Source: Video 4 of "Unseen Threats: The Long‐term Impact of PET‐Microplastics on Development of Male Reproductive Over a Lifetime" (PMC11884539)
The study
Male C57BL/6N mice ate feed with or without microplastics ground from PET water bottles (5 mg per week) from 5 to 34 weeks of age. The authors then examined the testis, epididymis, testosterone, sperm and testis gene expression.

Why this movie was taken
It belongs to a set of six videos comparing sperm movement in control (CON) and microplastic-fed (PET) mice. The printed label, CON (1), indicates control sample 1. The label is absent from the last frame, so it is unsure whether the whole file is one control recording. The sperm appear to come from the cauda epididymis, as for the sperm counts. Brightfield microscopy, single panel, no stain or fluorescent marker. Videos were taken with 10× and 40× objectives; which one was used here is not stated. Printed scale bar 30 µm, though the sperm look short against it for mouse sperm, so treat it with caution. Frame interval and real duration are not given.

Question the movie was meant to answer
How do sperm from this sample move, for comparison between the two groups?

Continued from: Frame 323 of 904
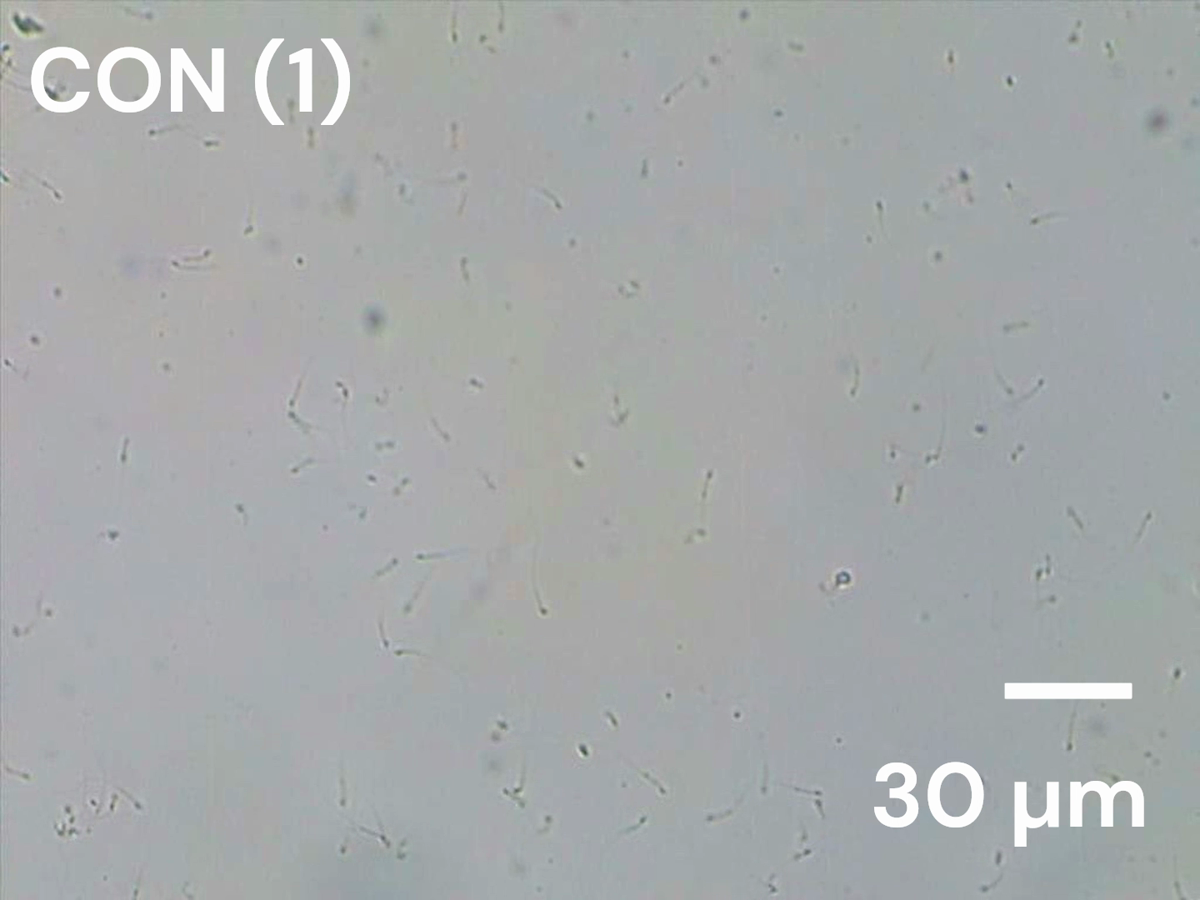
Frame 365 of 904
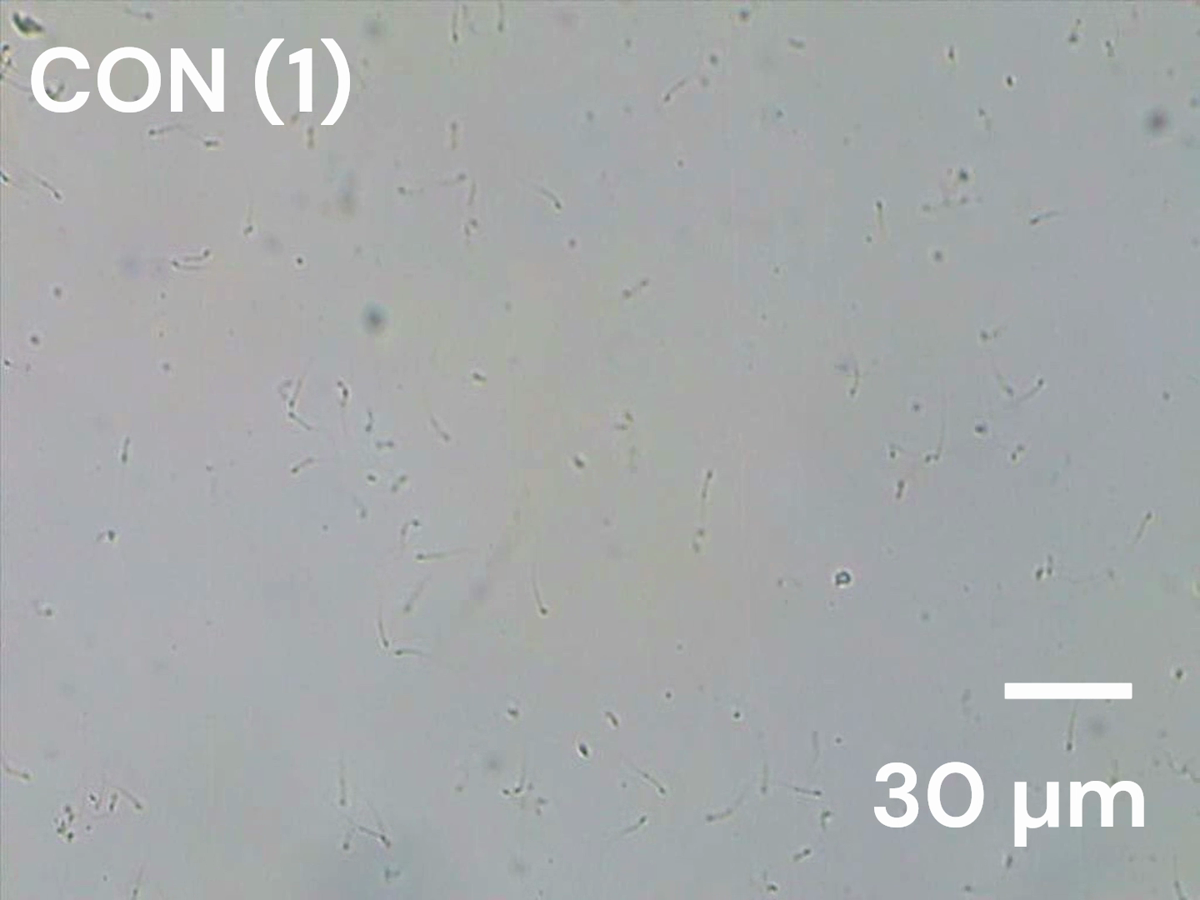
Sperm just above the centre keep bending in place, while others turn their bends into travel. Between the left-hand group and the upper row of sperm, one cell hooks and straightens while moving up by about a body length, ending just beneath a stiff-tailed neighbour. That neighbour does not beat visibly, yet it slides very slowly upward past the fixed cells of the upper row, so it is probably an inactive, unattached sperm carried by a weak current. The swimmer moves several times faster, so drift cannot account for it. Another, left of centre, reorients repeatedly as it advances a short way toward the central cells.

The upper deep-bending cell alternates between streak and shallow U without leaving. The overlapped pair below forms crossed and V-like shapes, then one long streak, and finally parts: the swimmer emerges on the far side while the central cell stays on its spot. The sperm at the motionless cell's tail end continues to bend and straighten. The one beside the round particle has moved on, so it was not firmly trapped there. Most stationary neighbours hold both place and curve.

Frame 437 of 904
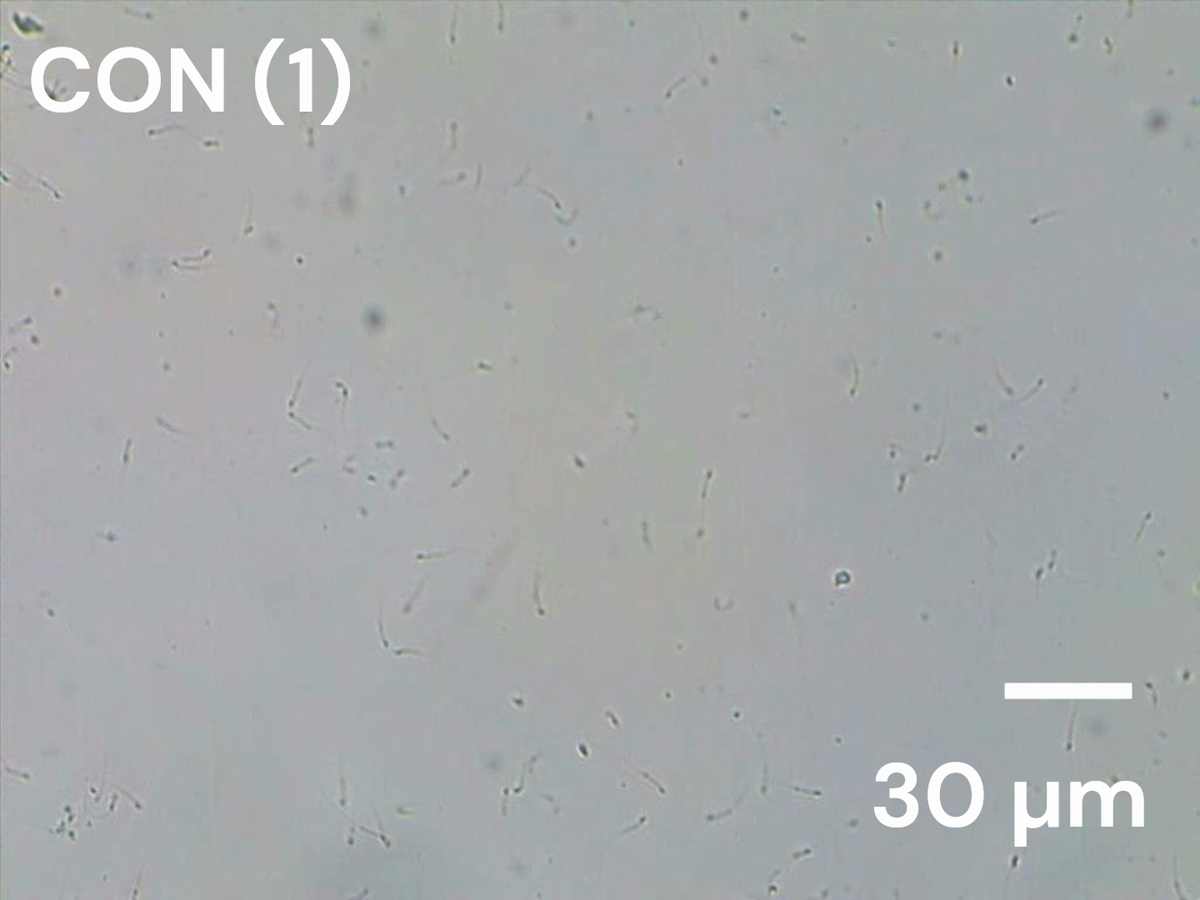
Several sperm turn flagellar bending into sustained travel, and the pair below the upper deep-bending cell is now clearly two cells. The swimmer that came down from above has passed the central cell and continues on the same heading by more than a body length, bending and straightening as it goes. The central cell never left and keeps its own rhythmic beat, so the traveller was a passer-by and not a freed tethered cell.

Just right of the left-hand group, another sperm hooks, shortens and straightens as it moves obliquely upward. A third, left of the round particle, advances sideways and ends in a U. A fourth swims down onto a stationary sperm until they overlap. These different headings fit self-propulsion, not flow. Deep bends or rolling account for the changing shapes, and each swimmer still gains about one to two visible body lengths over the interval.

The upper deep-bending cell and the one at the motionless cell's tail end keep bending with little headway. Most stationary sperm are unchanged.

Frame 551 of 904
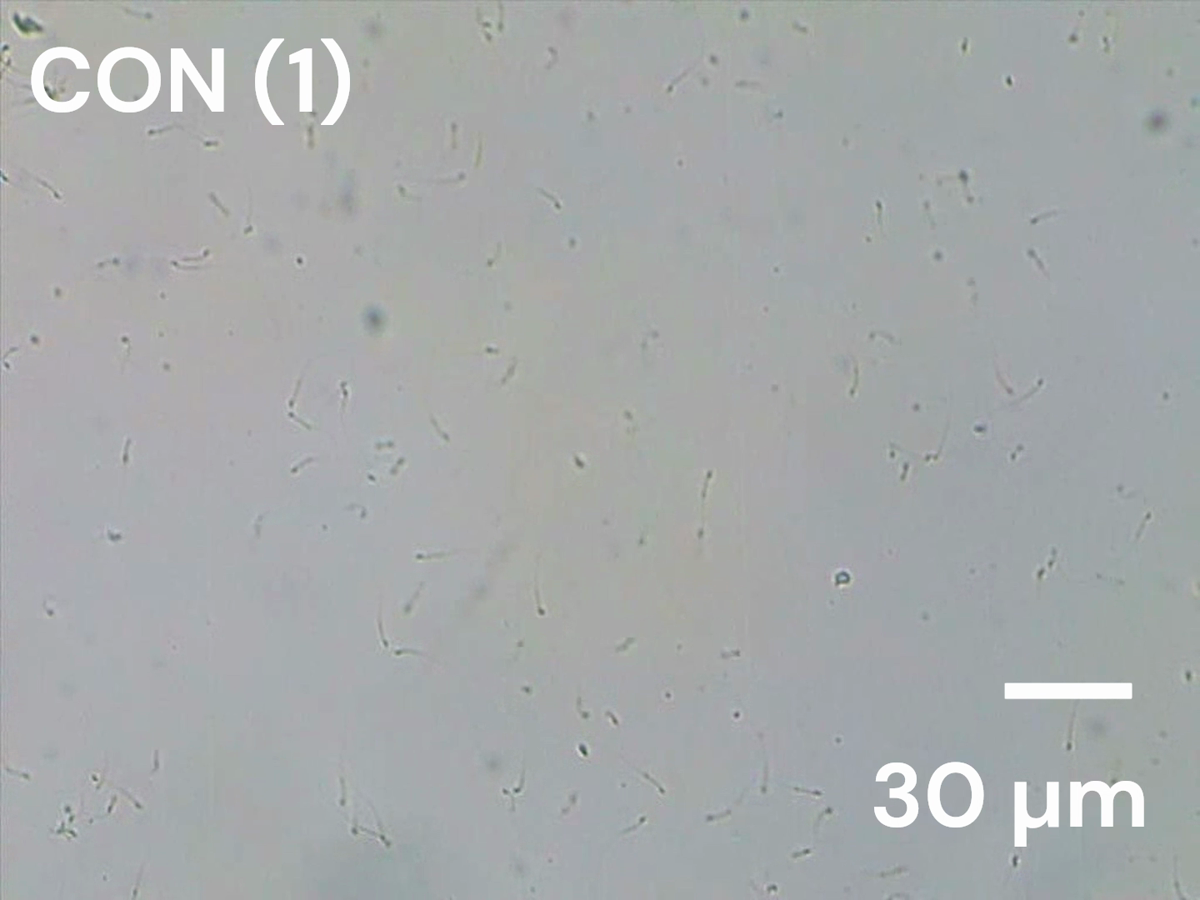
Many sperm now hold a course long enough to show sustained progression. One just right of the left-hand group, probably the oblique traveller noted earlier, moves steadily up toward the upper row by about three visible body lengths, and a faster one climbs about four right of the centre. The first bends, shortens and straightens at nearly every step, yet its heading barely changes. Mouse sperm are known to roll in step with the beat, which averages out a lopsided beat into a straight path [PMC4354980]; rolling through focus would fit these shape changes. Another sperm, left of the lower group, also climbs, crossing a compact, slowly drifting body without sticking to it.

The downward traveller from the overlapped pair continues until it meets the U-shaped sperm from near the round particle. Two sperm then separate in opposite directions, most simply each keeping its own heading, so contact or close passage does not bind them.

The upper deep-bending cell and the one at the motionless cell's tail end still flex in place, so dynein activity persists without travel. Most stationary sperm keep their curves.

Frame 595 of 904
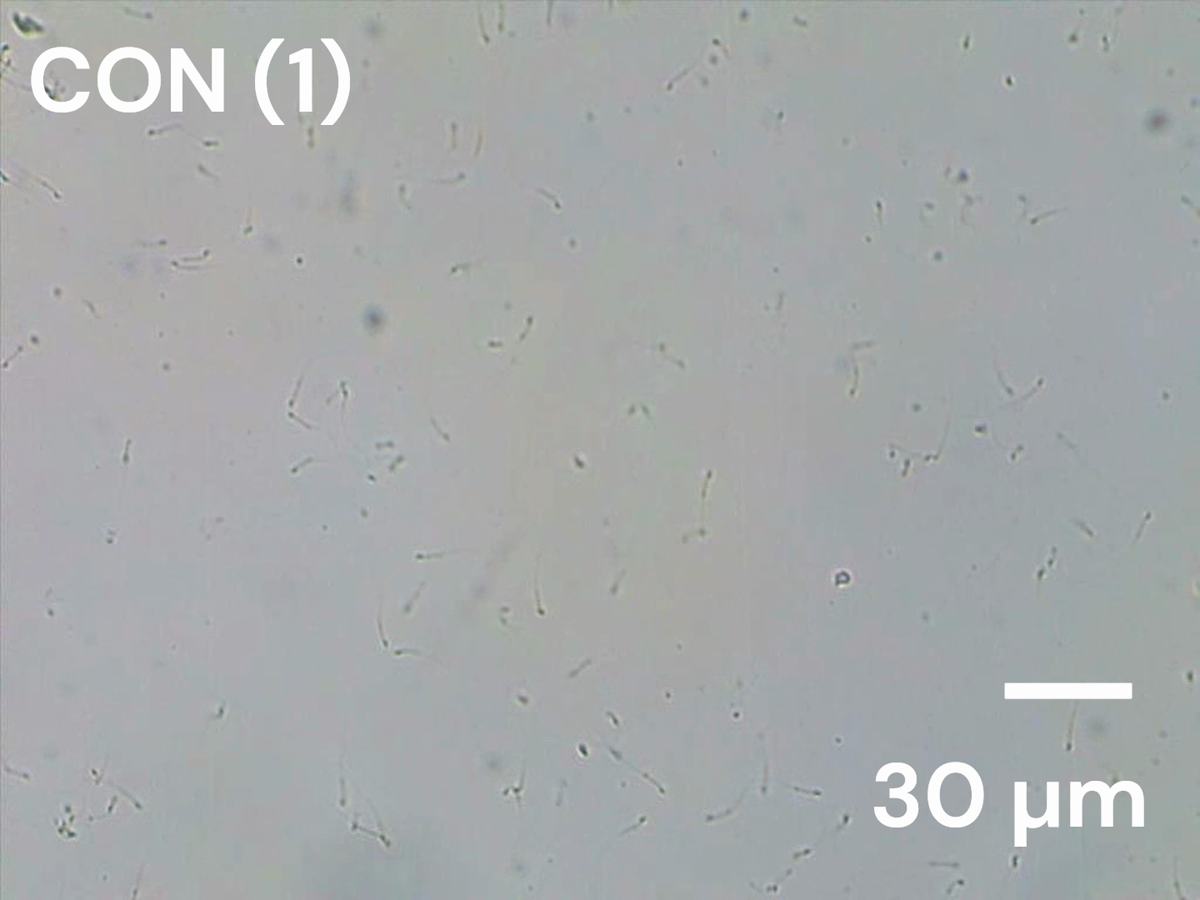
Swimmers below the centre now spread in different directions, so their own flagella, not a current, carry them. One sperm descends obliquely onto a small stationary body, overlaps it, then reappears beyond it beside a motionless sperm's tail. It may have slid past the body or passed at another depth, but either way it did not stick. Nearby, one cell swims sideways and slightly downward, another descends, and a third climbs beside a stationary long-tailed sperm, each gaining about a body length, which is the usual pace of swimmers in this field over such an interval.

All of them hook, shorten or straighten along the way, as expected if large flagellar bends and rolling through focus accompany each stroke. Their headings stay fairly steady despite this, so the lopsided shapes seem to cancel over successive beats.

The sperm at the motionless cell's tail end alternates between hooked and sideways postures without leaving, so dynein-driven bending persists. Most immobile sperm keep their curves, and motility shows no visible decline.

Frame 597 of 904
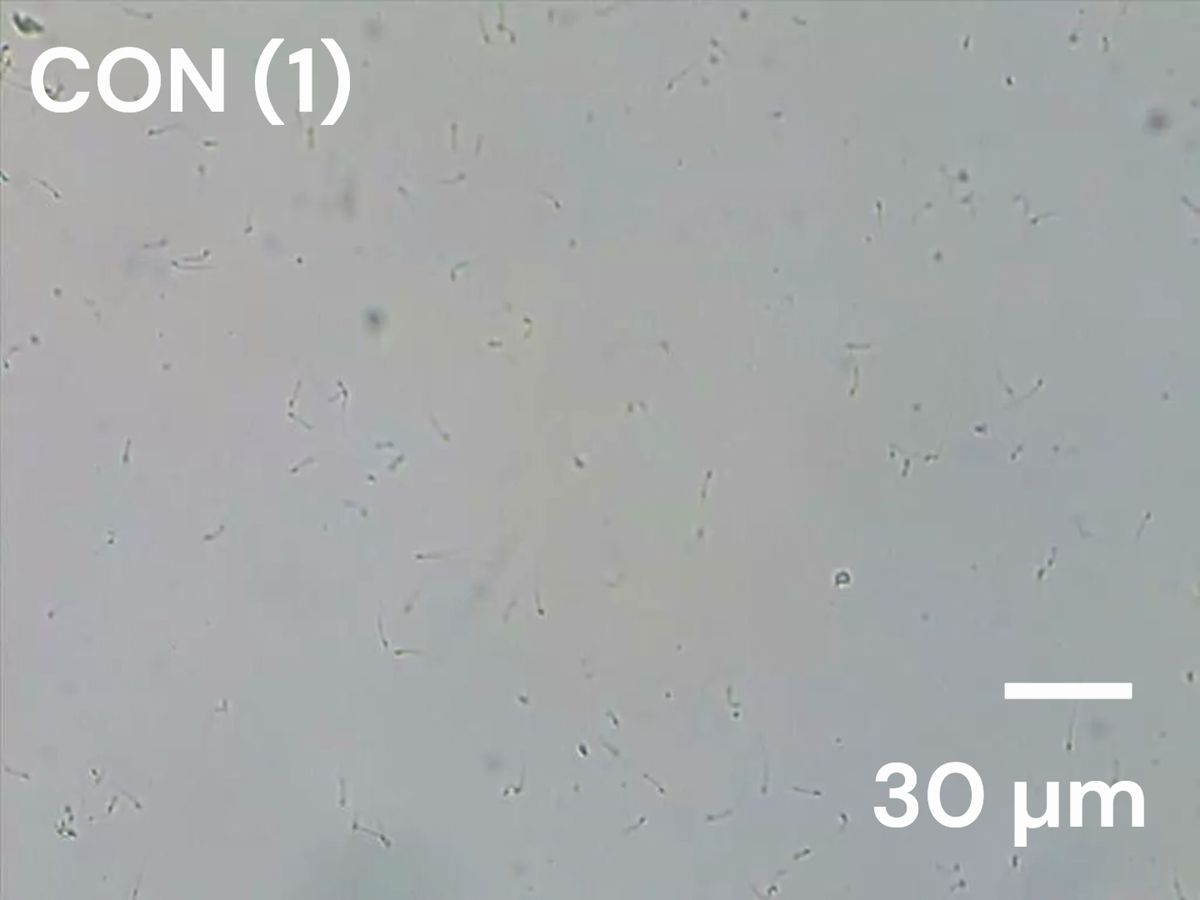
Within this two-frame step, motile sperm rebend their flagella almost in place, so the beat outpaces any visible travel and cell identity is fairly secure. To the right, between the round particle and a stationary straight sperm, one cell goes from a straight streak to a sharp V with little displacement, evidence that dyneins are actively bending its axoneme. Another, in the upper middle, hooks from a nearly straight posture, and one below the centre, left of the long motionless sperm, curves from a streak into a shallow U.

Other cells probably tilt or roll. Above the V-shaped cell, a faint streak becomes compact dots, while below the left-hand group a dot gives way to a streak. The sperm at the motionless cell's tail end loses its sideways bend and looks compact without leaving.

Thin tails also fade on motionless neighbours, so shortening alone is probably image clarity; only new bends count as beating. Those neighbours otherwise keep position and curve.

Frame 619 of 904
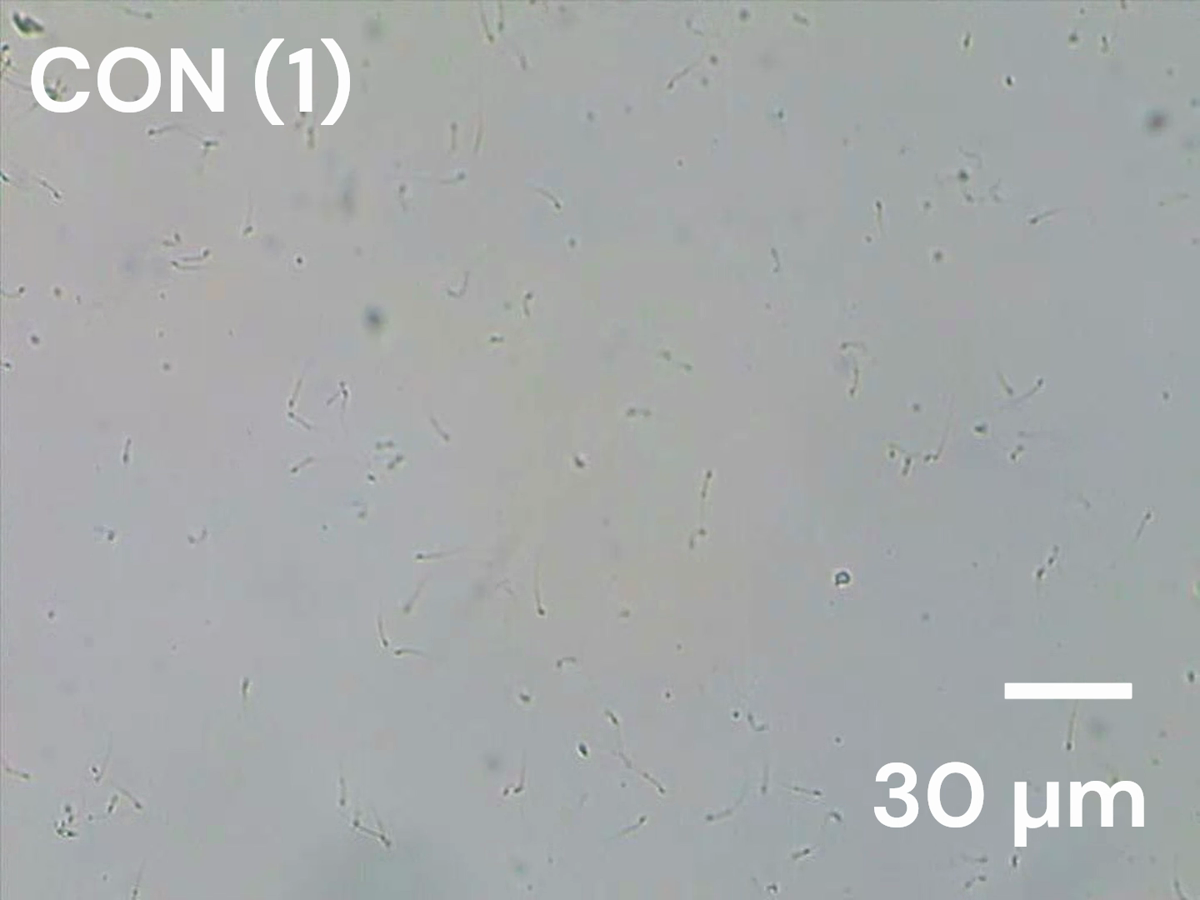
The sperm at the motionless neighbour's tail end now gives the best evidence for a tether. Its compact end, probably the head, stays against the neighbour's tail while its flagellum hangs straight, curls into a loop, swings sideways, straightens and curls again, one full cycle taking about 16 frames. The curl comes back on the same side each time. In other mouse sperm, attachment at the head base prevents rolling [PMC4354980], so a held head here would leave a lopsided beat uncorrected and turn its thrust into pulling in place. The upper deep-bending cell and the one remaining below it likewise alternate between U and streak on their own spots.

Other sperm travel, though the interval is too short for more than about a body length. The hooked cell in the upper middle straightens, hooks again and edges upward. Below the centre, one gains a short distance sideways while another shifts slightly downward, and a third bends its way down past a small stationary body. Their differing headings again argue against flow. Most immobile sperm keep their position and tail curve, so the mixed activity persists without visible decline.

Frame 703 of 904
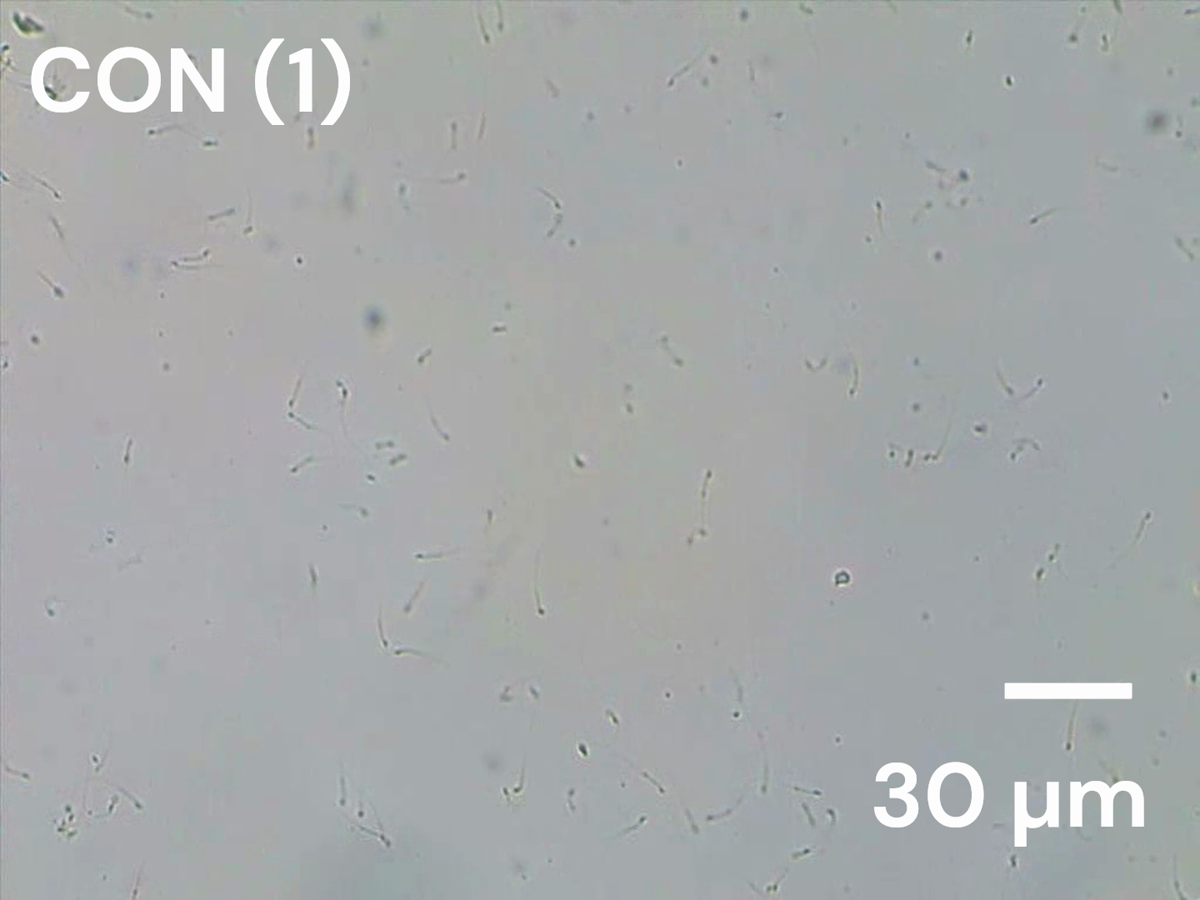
Several sperm now progress steadily, each holding its own heading while its flagellum rebends. In the upper middle, two neighbouring cells part in opposite directions: one climbs until it lies just beneath a motionless sperm, while the other descends obliquely, each gaining more than a visible body length. Such divergence between close neighbours is hard to explain by flow. Below the centre, a compact dot opens into a flexing streak and travels obliquely down to a small stationary body, so at least this dot was probably a sperm seen end-on or out of focus. Another cell climbs past the tail of a motionless sperm. Rolling may average out their lopsided bends and keep the paths fairly straight.

The lower of the two deep-bending cells above the centre arches and swings through roughly a right angle with little displacement, suggesting pivoting about a tether or tight turning. The cell at the motionless sperm's tail end still swings its flagellum without leaving. Most immobile sperm remain unchanged.

